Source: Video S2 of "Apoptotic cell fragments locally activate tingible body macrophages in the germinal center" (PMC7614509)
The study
The authors use reporter mice and intravital two-photon microscopy of lymph nodes to study the origin and behaviour of tingible body macrophages (TBMs), which clear dead cells in germinal centers (GCs).

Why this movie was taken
It is part of the basic description of cell behaviour in the GC. It shows the inguinal lymph node of a CD169-Tom mouse given fluorescent B and T cells and immunized with HEL-OVA (day 10, according to the matching figure). Blue: second harmonic signal (capsule). Cyan: CFP OT-II T cells. Green: Kaede SWHEL B cells, specific for HEL. Red: tdTomato in CD169-lineage cells, including subcapsular sinus macrophages (SSM) and TBMs. Overlaid spots: white for GC B cells, magenta for TBMs; TBM tracks are also magenta. A dashed line outlines the GC. Lettered segments play one after another, from (A) 3D view to (D) Tracking TBMs, so the clock may restart. Stacks were typically taken every 30 s; the last frame reads 00:39:32. Scale bar 50 µm.

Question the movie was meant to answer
How do GC B cells and TBMs behave over time, and how do their tracks compare?

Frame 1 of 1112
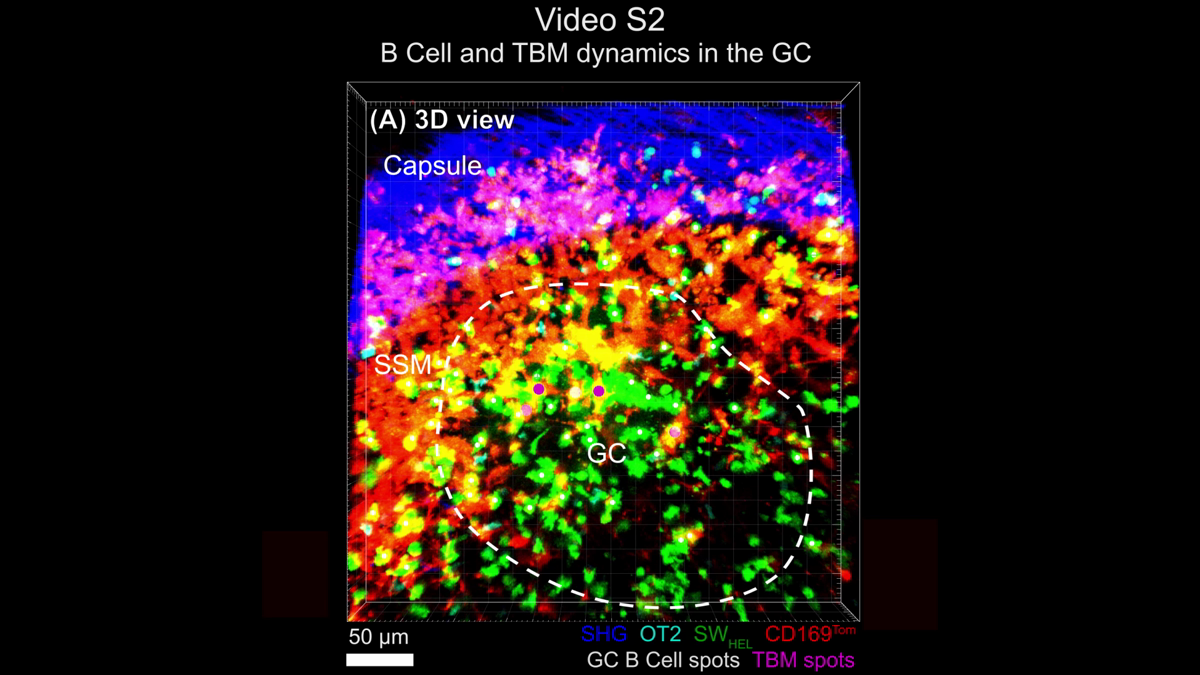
This lymph node is ten days into its response to HEL-OVA, and a germinal center has formed beneath the capsule, whose collagen gives the second harmonic signal. Kaede-labelled SWHEL B cells crowd the outlined GC and spread beyond it, while CD169-lineage macrophages form a dense tdTomato-positive sheet under the capsule, where subcapsular sinus macrophages are known to sample incoming lymph. CFP-labelled OT-II T cells are sparse, with several near the capsule and a few in or around the GC; from other work, such helper cells deliver survival signals to B cells that present antigen well.

In germinal centers generally, B cells divide, mutate their receptors and compete for antigen and T cell help, and many die by apoptosis. TBMs engulf these corpses before they break down and release their contents. The experiment asks whether TBMs seek out dying cells or stay put while motile B cells move among them.

The GC is already well populated, with many marked B cells but only five marked TBMs, four grouped together and one apart, so each macrophage probably serves many neighbours. Kaede and tdTomato overlap in places, but cells stacked in depth could produce this, so it does not establish engulfment. One time point cannot yet show how either population moves.

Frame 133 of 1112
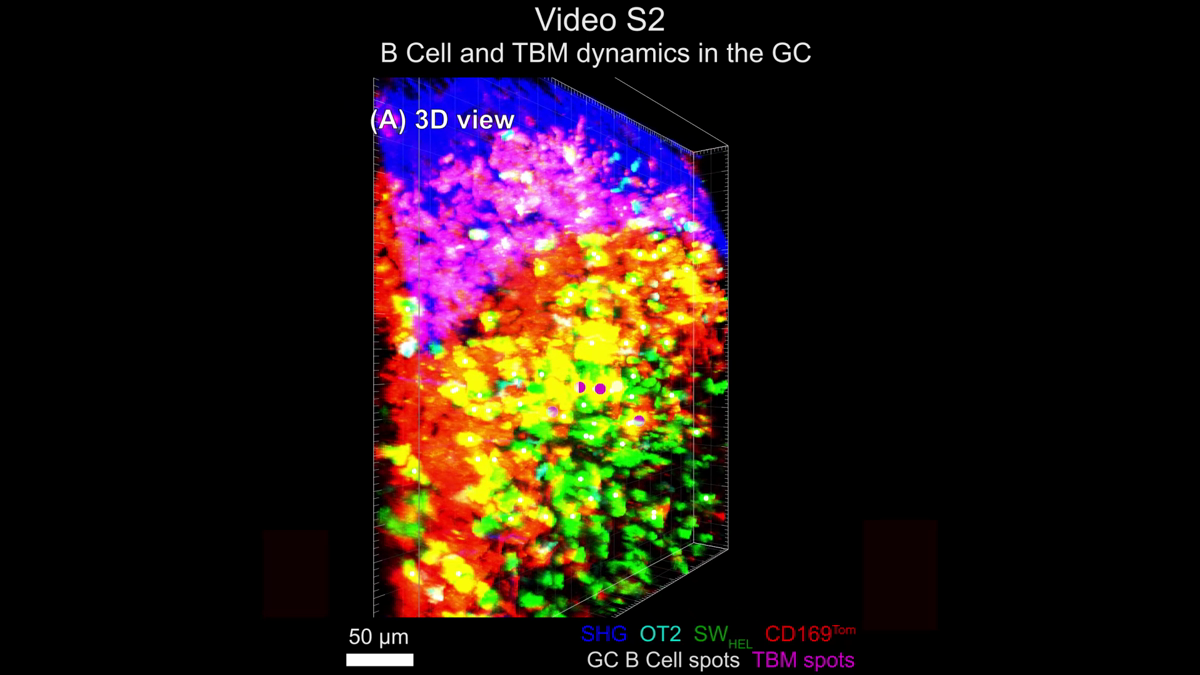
The cells show no clear movement of their own here: the volume is held still, then turned, so their apparent shifts reflect viewpoint rather than migration. What the turn does reveal is how the node is layered. The collagen capsule caps the tissue, the CD169-lineage macrophages spread beneath it as a broad sheet that curves over the follicle, and Kaede-labelled B cells fill the tissue deeper in. This arrangement fits the known role of subcapsular sinus macrophages, which face incoming lymph and can pass antigen to B cells below.

The marked TBMs lie among the B cells, and some of their spots are now partly hidden by surrounding signal, as expected if these macrophages are embedded in the GC. There they could probably reach dying neighbours without travelling far, though this is untested so far. Kaede and tdTomato overlap far more in the oblique view, which strengthens the earlier caution that much of it comes from cells stacked in depth rather than engulfment.

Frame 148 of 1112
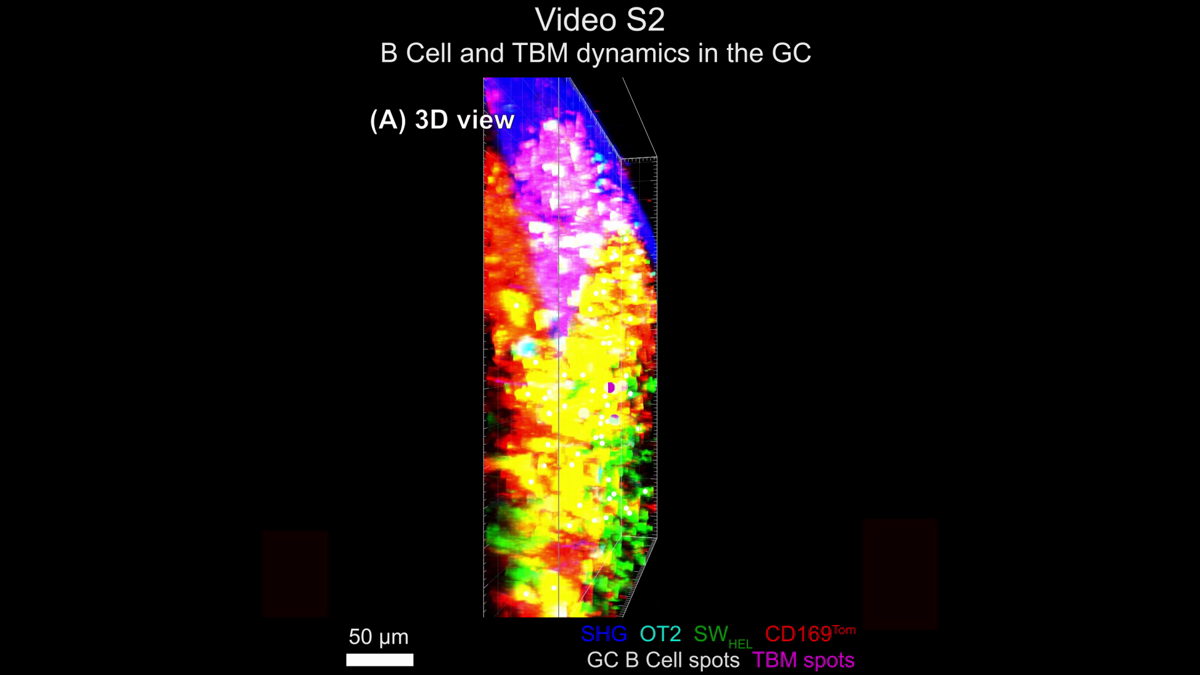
The germinal center's cells still show no movement of their own. The volume keeps turning toward edge-on, and B cells, T cells and macrophages shift together as one rigid block. Two marked TBMs draw together until their spots coincide, but they have only lined up in depth: the macrophages have not migrated, met or fused. Likewise, the fall to two visible TBM spots reflects concealment, not cell loss.

Kaede and tdTomato now overlap across most of the follicle. Because this overlap grew without any biological change, it cannot report B cells being engulfed.

The side view adds some tissue organization: tdTomato is strongest toward one side of the slab and beneath the capsule, while the visible TBMs sit toward the side richer in Kaede-labelled B cells. That fits TBMs being a separate population within the GC, apart from the subcapsular macrophage sheet, probably within reach of dying B cells. Whether they stay put or search remains untested.

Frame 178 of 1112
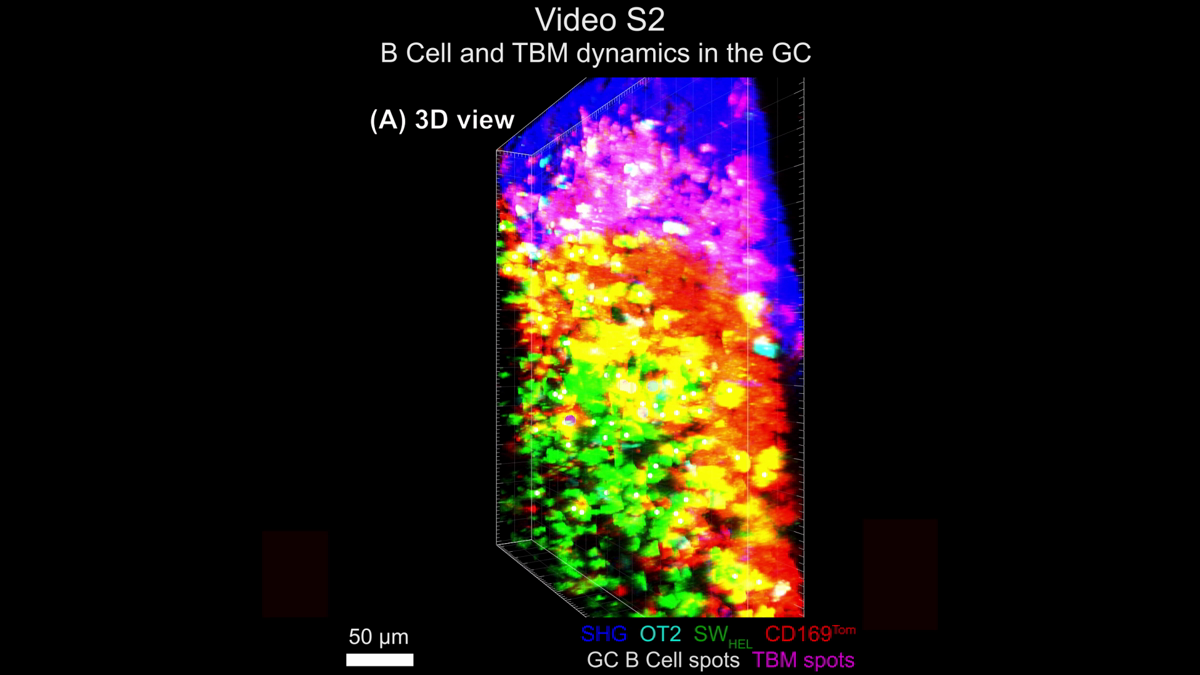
The germinal center's cells again show no movement of their own. The frozen volume turns through edge-on and opens onto its other face, and B cells, T cells and macrophages all keep their relative places. Kaede-labelled B cells, merged with tdTomato in side view, separate again over much of the follicle, confirming that most of that overlap was depth stacking. The B cells still overlapping lie mainly against the macrophage-rich region near the capsule, so engulfment remains unproven.

One marked TBM is clearly visible, surrounded by Kaede-labelled B cells and away from the densest tdTomato sheet. This supports TBMs being embedded among the cells they would clear; the others are probably hidden.

Edge-on, the imaged tissue is only about one scale bar thick, probably just part of the GC's depth. Motile B cells could therefore enter or leave it, cutting their tracks short, whereas a macrophage that stays put would remain in view. That matters when the tracks are compared.

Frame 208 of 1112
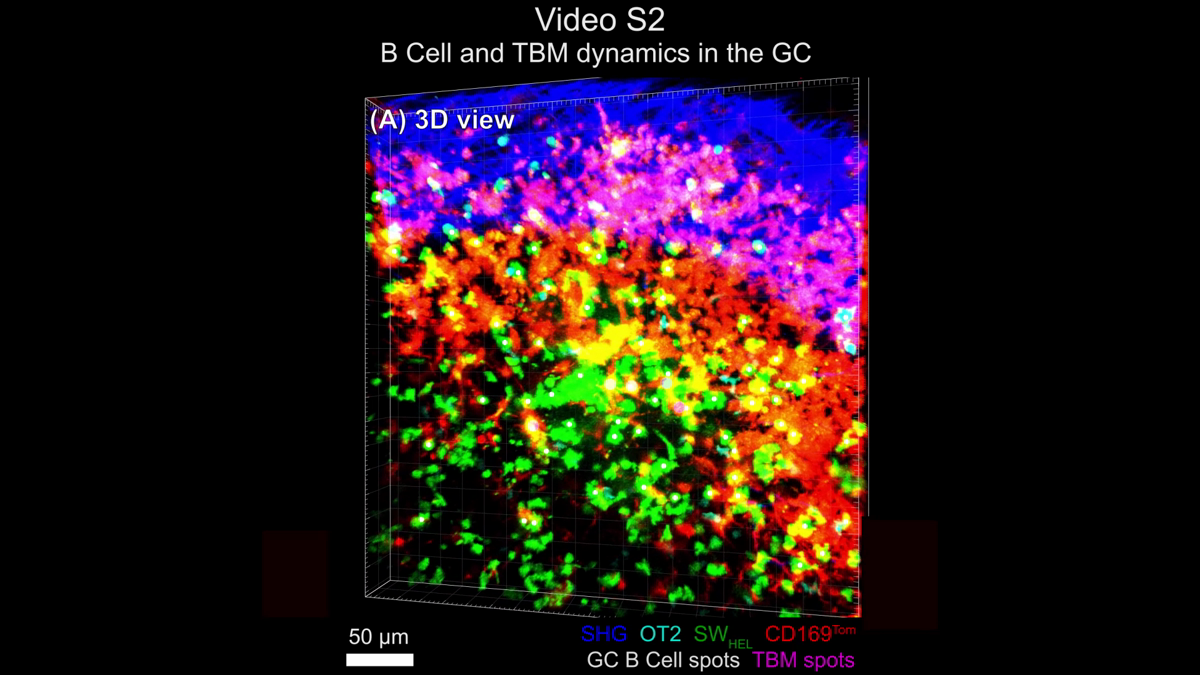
The germinal center's cells still show no movement of their own. The frozen volume turns back toward a broad view, and B cells, T cells and macrophages separate because they no longer line up in depth. The marked TBMs' spots appear and fade with the viewing angle alone, so no macrophage is arriving or leaving.

The open view shows two arrangements of CD169-lineage cells. Near the capsule they form an almost continuous sheet broken by small gaps, whereas deeper in, scattered tdTomato-positive cells, some elongated or branched, lie between individual Kaede-labelled B cells. Such processes could let a TBM contact corpses without moving its body, but not every one of these cells is marked as a TBM, and none is seen capturing anything.

A patch of Kaede and tdTomato overlap near the GC's center persists through the turn. That suggests closer contact, or possibly ingested B cell material, but the sheet behind it could still contribute.

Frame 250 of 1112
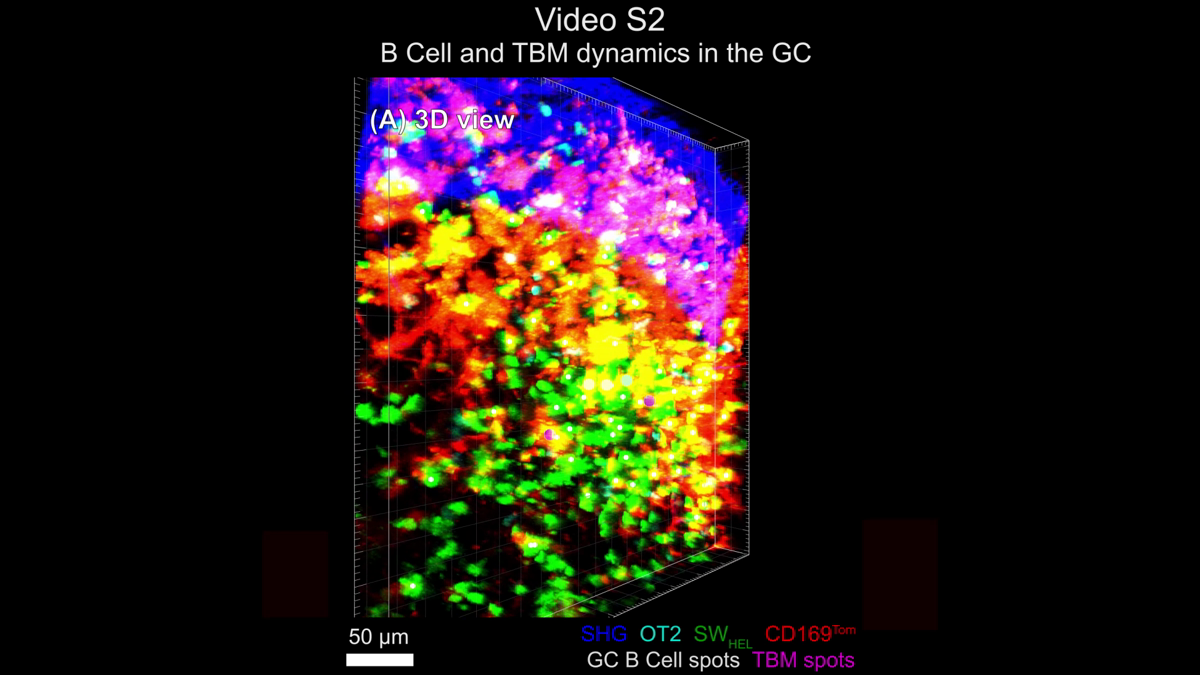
The germinal center's cells still show no movement of their own. The frozen volume swings past face-on into the opposite oblique view, and B cells and macrophages again overlap along the side that is foreshortened, so this is not new contact or uptake. The central patch where Kaede and tdTomato coincide remains, but this view also lines it up with the macrophage sheet, so it still cannot be called ingested material.

All five marked TBMs can be made out, although some markers take on the tint of whatever signal lies in line with them: one alternates between the TBM label and a paler tone without any change in the cell. Four lie close together in the B cell-rich center, with the fifth a short way off. Grouped like this, several TBMs could share the local clearance of dying B cells, although no corpse is visible and their behaviour over time is still untested.

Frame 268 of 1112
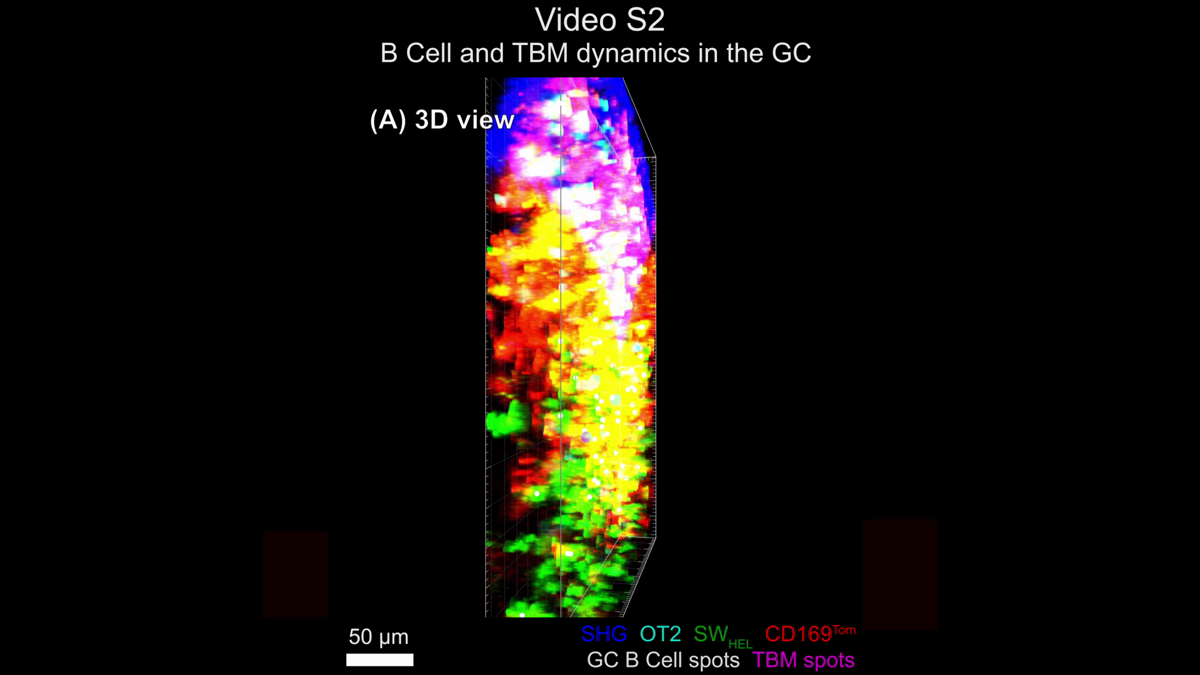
The germinal center's cells still show no movement of their own; the frozen volume turns back toward edge-on, and B cells, T cells and macrophages shift together. The close trio of marked TBMs seems to merge only because these macrophages come into line, and B cells look stretched because depth is resolved more coarsely, not because they have polarized to crawl.

The tissue layout holds up from this side. The capsule's collagen reaches only part of the volume, tapering to a point above the B cell-rich zone. The marked B cells and the marked TBMs are foreshortened into the same crowded band, which is partly an effect of the view but again places the macrophages among the cells they would clear.

The TBM set slightly apart is most informative: its tdTomato-positive body keeps a Kaede-positive patch beside it through much of the turn, before signal in line with it obscures the view. That could be a touching B cell or ingested material; only following it over time might separate these.

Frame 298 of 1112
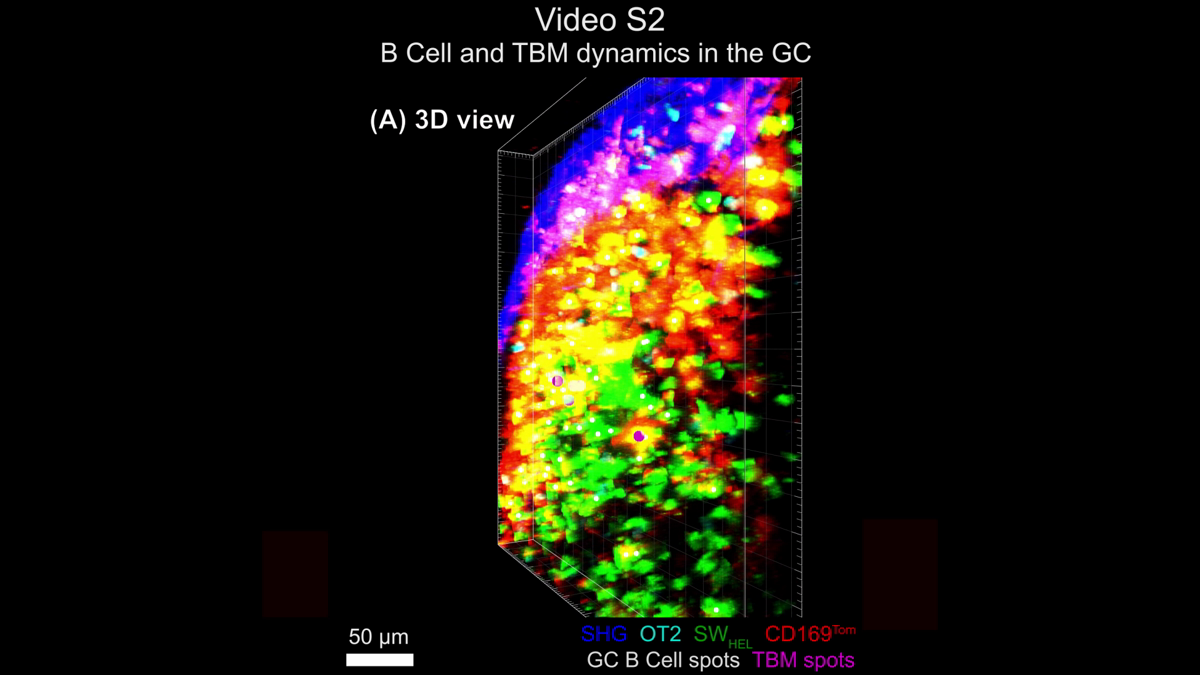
The germinal center's cells still show no movement of their own. The frozen volume passes through edge-on and opens onto the opposite oblique view, separating cells that had been stacked in depth.

The slightly separate TBM gives the clearest evidence: its marker sits in a tdTomato-positive body rimmed by Kaede overlap, with individual B cells around it. Seeing this overlap again from another side makes close B cell contact or ingested B cell material more likely than chance alignment, though blur along the depth axis could still merge touching cells. The other four marked TBMs bunch together against the macrophage-rich side because the oblique view compresses them, so their contacts are harder to read.

Marked B cells spread widely, many overlapping the macrophage-rich zone toward the capsule, so B cells reach well beyond the TBM cluster. How clearance covers that area depends on which cells move, still untested.

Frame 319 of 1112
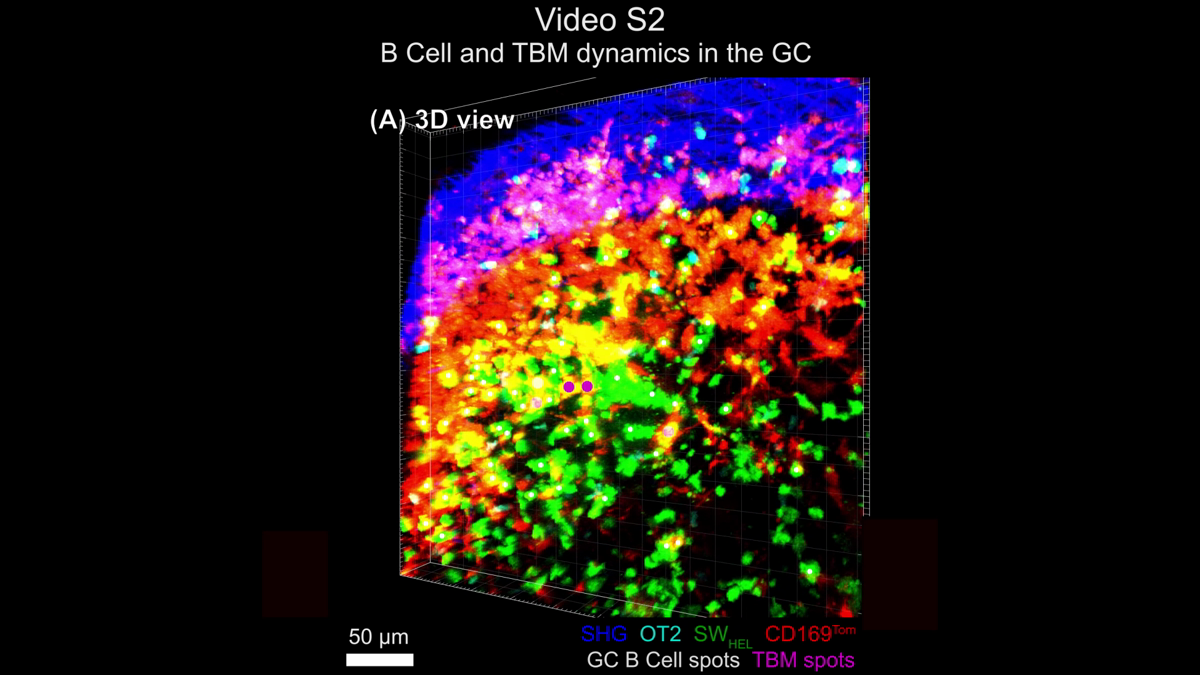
The germinal center's cells still show no movement of their own; the frozen volume turns toward face-on, and macrophages and B cells spread apart together. This brings back the group of four marked TBMs. Two appear side by side at the edge of a dense Kaede-positive patch. The patch is far wider than one lymphocyte, so it is probably many packed B cells that the imaging cannot separate.

The slightly separate TBM keeps its Kaede overlap within a tdTomato-positive rim, again favouring close contact or ingested B cell material. It tapers into a blunt projection toward the capsule, and a thin tdTomato-positive strand runs from its flank to a branched tdTomato-positive neighbour. The strand could be its own arm, which would extend its reach without travel, or the neighbour's.

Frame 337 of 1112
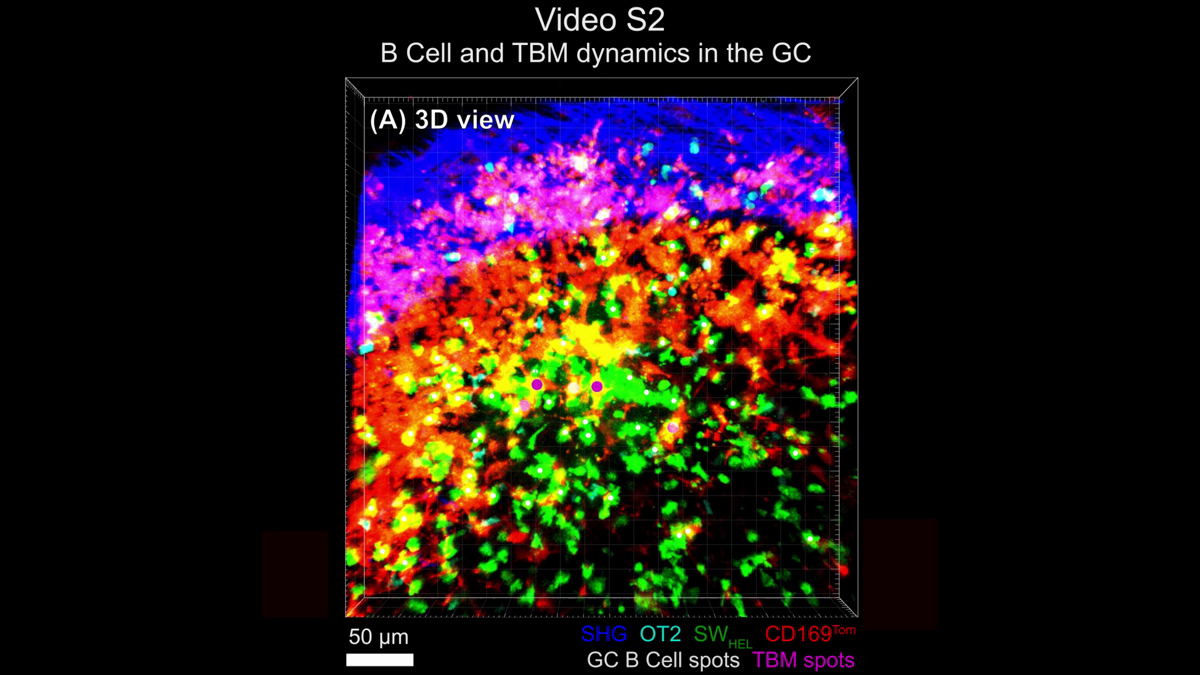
The germinal center's cells still show no movement of their own; the frozen volume finishes turning to face-on, so the widening gaps between macrophages are not migration. This view resolves four marked TBMs spread across roughly 55-60 µm of the B cell-rich center, with the fifth about 65 µm from its nearest marked neighbour. Kaede-labelled B cells fill the space between, so these TBMs probably divide the GC into neighbouring clearance areas, although depth is not included in these distances.

The separate TBM keeps its Kaede overlap, its projection toward the capsule and, more faintly, the thin tdTomato-positive strand to its branched neighbour. Because the strand holds together as the viewing angle changes, it is more likely a real process than cells lined up in depth, though which of the two cells owns it is not resolved.

